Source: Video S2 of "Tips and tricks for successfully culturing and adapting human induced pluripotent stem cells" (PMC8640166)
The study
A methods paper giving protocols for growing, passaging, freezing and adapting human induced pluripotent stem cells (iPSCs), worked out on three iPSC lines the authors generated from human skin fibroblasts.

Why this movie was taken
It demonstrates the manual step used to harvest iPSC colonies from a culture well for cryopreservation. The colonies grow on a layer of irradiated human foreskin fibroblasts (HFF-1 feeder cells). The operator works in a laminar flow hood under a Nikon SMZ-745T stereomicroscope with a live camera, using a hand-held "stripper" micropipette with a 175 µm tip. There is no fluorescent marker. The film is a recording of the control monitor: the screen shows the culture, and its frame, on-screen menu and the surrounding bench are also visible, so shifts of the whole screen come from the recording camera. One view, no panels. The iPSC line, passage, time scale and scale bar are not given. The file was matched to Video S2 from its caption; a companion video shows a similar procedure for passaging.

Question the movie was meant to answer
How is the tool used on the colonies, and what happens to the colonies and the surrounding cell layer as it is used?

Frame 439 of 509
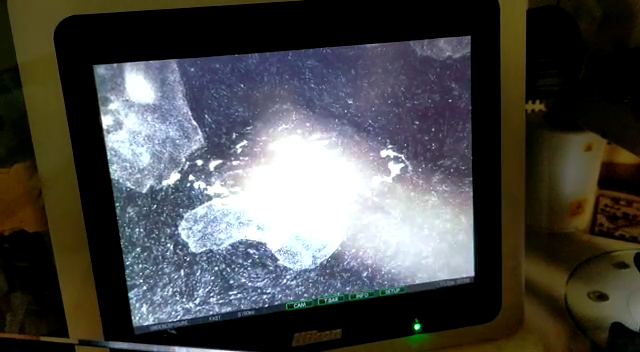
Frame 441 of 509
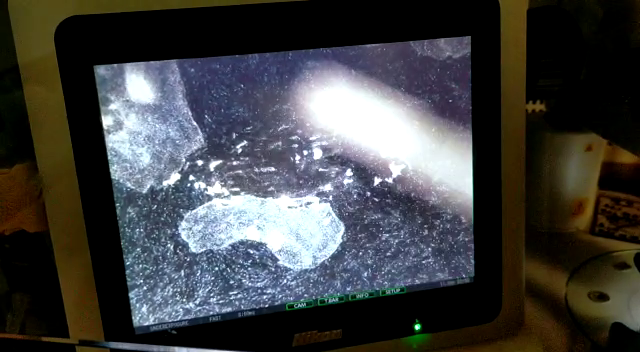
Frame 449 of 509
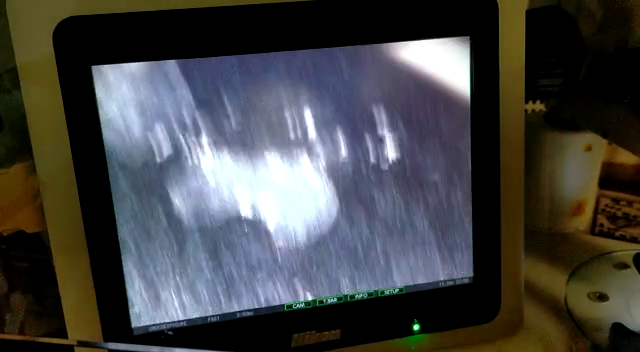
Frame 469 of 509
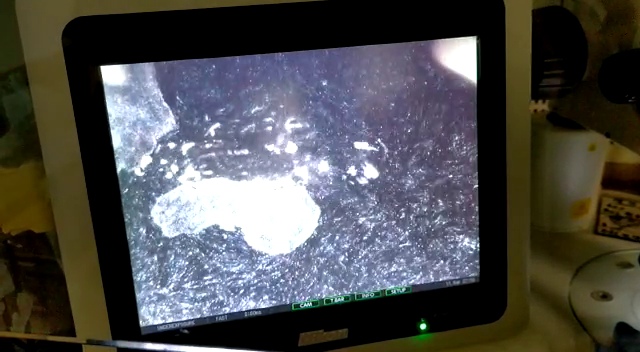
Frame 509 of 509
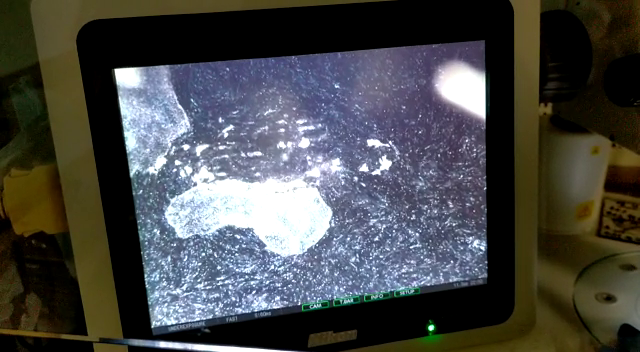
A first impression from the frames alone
The two hooked lumps move apart and partly together again, with the lump at the streak apparently moving less. Seen: at 435-436 the two lumps sit close together along the streak. At 469 a clear gap separates them, at 479 it narrows, and at 494-509 it is intermediate. The lower lump changes position most, while the upper lump stays near the streak's upper end and looks drawn out toward it. Inference: the upper lump may be pinned at the streak and the lower one joined to it or to the floor by an unseen compliant link such as matrix, DNA or a thread of cells. The alternative is two loose pieces carried to and fro by sloshing medium. A pinned object and a compliant link would be more specific than a general tether.

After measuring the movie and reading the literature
Colony pieces rock together with sloshing medium
After the operator shifts the culture well, all five bright pieces measured rock back and forth together and settle, as expected from sloshing liquid, so the two lumps that part and close need no hidden thread or anchor, although a weak attachment cannot be excluded.

When the operator finishes shredding the colony lobe, the tool is withdrawn and the well is moved. The feeder lawn jumps on the monitor between about frames 441 and 466, then holds nearly still. Two bright lumps beside a curved streak then part and partly rejoin, as the first reader saw. Against the registered lawn their gap runs 27.6, 18.8, 24.9, 20.8, 23.7 and 22.3 px at frames 470, 475, 485, 489, 496 and 501: a decaying oscillation.

The proposed meaning is not supported. Five of five measured pieces, the two lumps and three neighbours, rock in phase (r 0.97-0.99) with period 12.2-12.5 frames. The upper lump travels 11 px, more than all three neighbours (6-10 px). Its tail tip swings about 15 px while the streak stays still. The streak was on the lawn from frame 1 and bare at 255. The changing gap is the difference between a large and a smaller copy of one motion.

In Video S1, two of two freshly ejected lumps rock after another well shift, with period 12.4 ± 0.2 frames. The same period for different pieces in a different clip points to the liquid as the common driver. With an assumed six-well plate, 2 mm depth and 25-30 frames per second, the first slosh mode has about this period, but neither depth nor frame rate is given, and the formula used in PMC7983807 would give a slower slosh.

Several measurements limit this. A shared period does not exclude attachment: in an earlier S1 shift two flaps stay still, while two lumps move only 1-2 px, one with a weak wobble of similar period. Before the well moved, at 407-430, the upper lump stayed within about 2 px while the lower shifted about 14, so the upper may lie more firmly, though the tool shaft overlay only the lower. One faint line between the lumps at 460-462 leaves a weak strand barely possible. On the other side, the lumps settle displaced from their start, the lower by about 12 px, which a fixed anchor would resist.

Seen: common decaying motion after the well shift. Inferred: sloshing as the cause. Untested: height, sticking and any link; these need controlled flow and staining. The paper's text passages and all five figure files do not mention the effect. Sloshing medium moving loose cells is known (PMC7983807). This is ordinary handling physics and a warning against reading tethers from co-moving fragments.

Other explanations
1) U pinned at the streak, about 3%. For: U hardly moved at 407-430 while L did, and its tail often overlies the streak's upper end. Against: U moves 11 px and its tail tip about 15 px past a streak that neither moves nor bends; a gap opens at 469-470; the streak was there at frame 1 and bare at 255, before U lay beside it. 2) A strand between U and L or to the floor, about 5% between the lumps. For: a faint line at 460-462. Against: one held monitor image in a time of motion smear, not resolved at 469-470; the settled gap grew from 17 to 23 px. 3) Some pieces, U included, weakly stuck to the lawn somewhere, and rocking on it under the slosh: about 25%, compatible with the main reading; it would explain the 6-22 px spread, as would height. 4) Camera shake, refocus or display artefact alone, about 2%: motion is relative to lawn beside the lumps, but smear does distort shapes in single frames.

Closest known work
Nearest: PMC7983807, opened: 35-mm dishes with 2 mL medium, calculated lateral sloshing resonance 9.11 rad/s (87 rpm, 1.45 Hz), viscous near-floor layer 384-605 µm, cells redistributed by moving medium. Same: sloshing medium carries unattached cells over the floor. Differs: forced orbital motion, single cells. Its calculated resonance is slower than the 2.0-2.5 Hz implied here at 25-30 fps; it uses another coefficient than mine, so the frequency match depends on the formula. PMC7725740, opened: decay of lateral sloshing in a small cylinder; deep water, no cells. PMC6820801, not opened (abstract opening): medium sloshing in cell detachment. No paper on threads tethering iPSC fragments was found. Left as new: only that this is visible as free ring-down of colony fragments, a trivial instance.

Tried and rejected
Camera or bezel drift: removed by lawn registration, motion remains. Streak motion at 474-476: template overlapped by L. Phase difference of L (-0.70 against about -0.48 rad): about 2 standard errors at coarse refresh, not claimed. 'Same period proves no tether': dropped after a check. 'U is certainly loose': dropped because U stayed put at 407-430. Frames 441-454 were too blurred or unstable to fit. S1 frames 757-759 lost tracking and were not used, and they spoil three of the four S1 fits in a check.

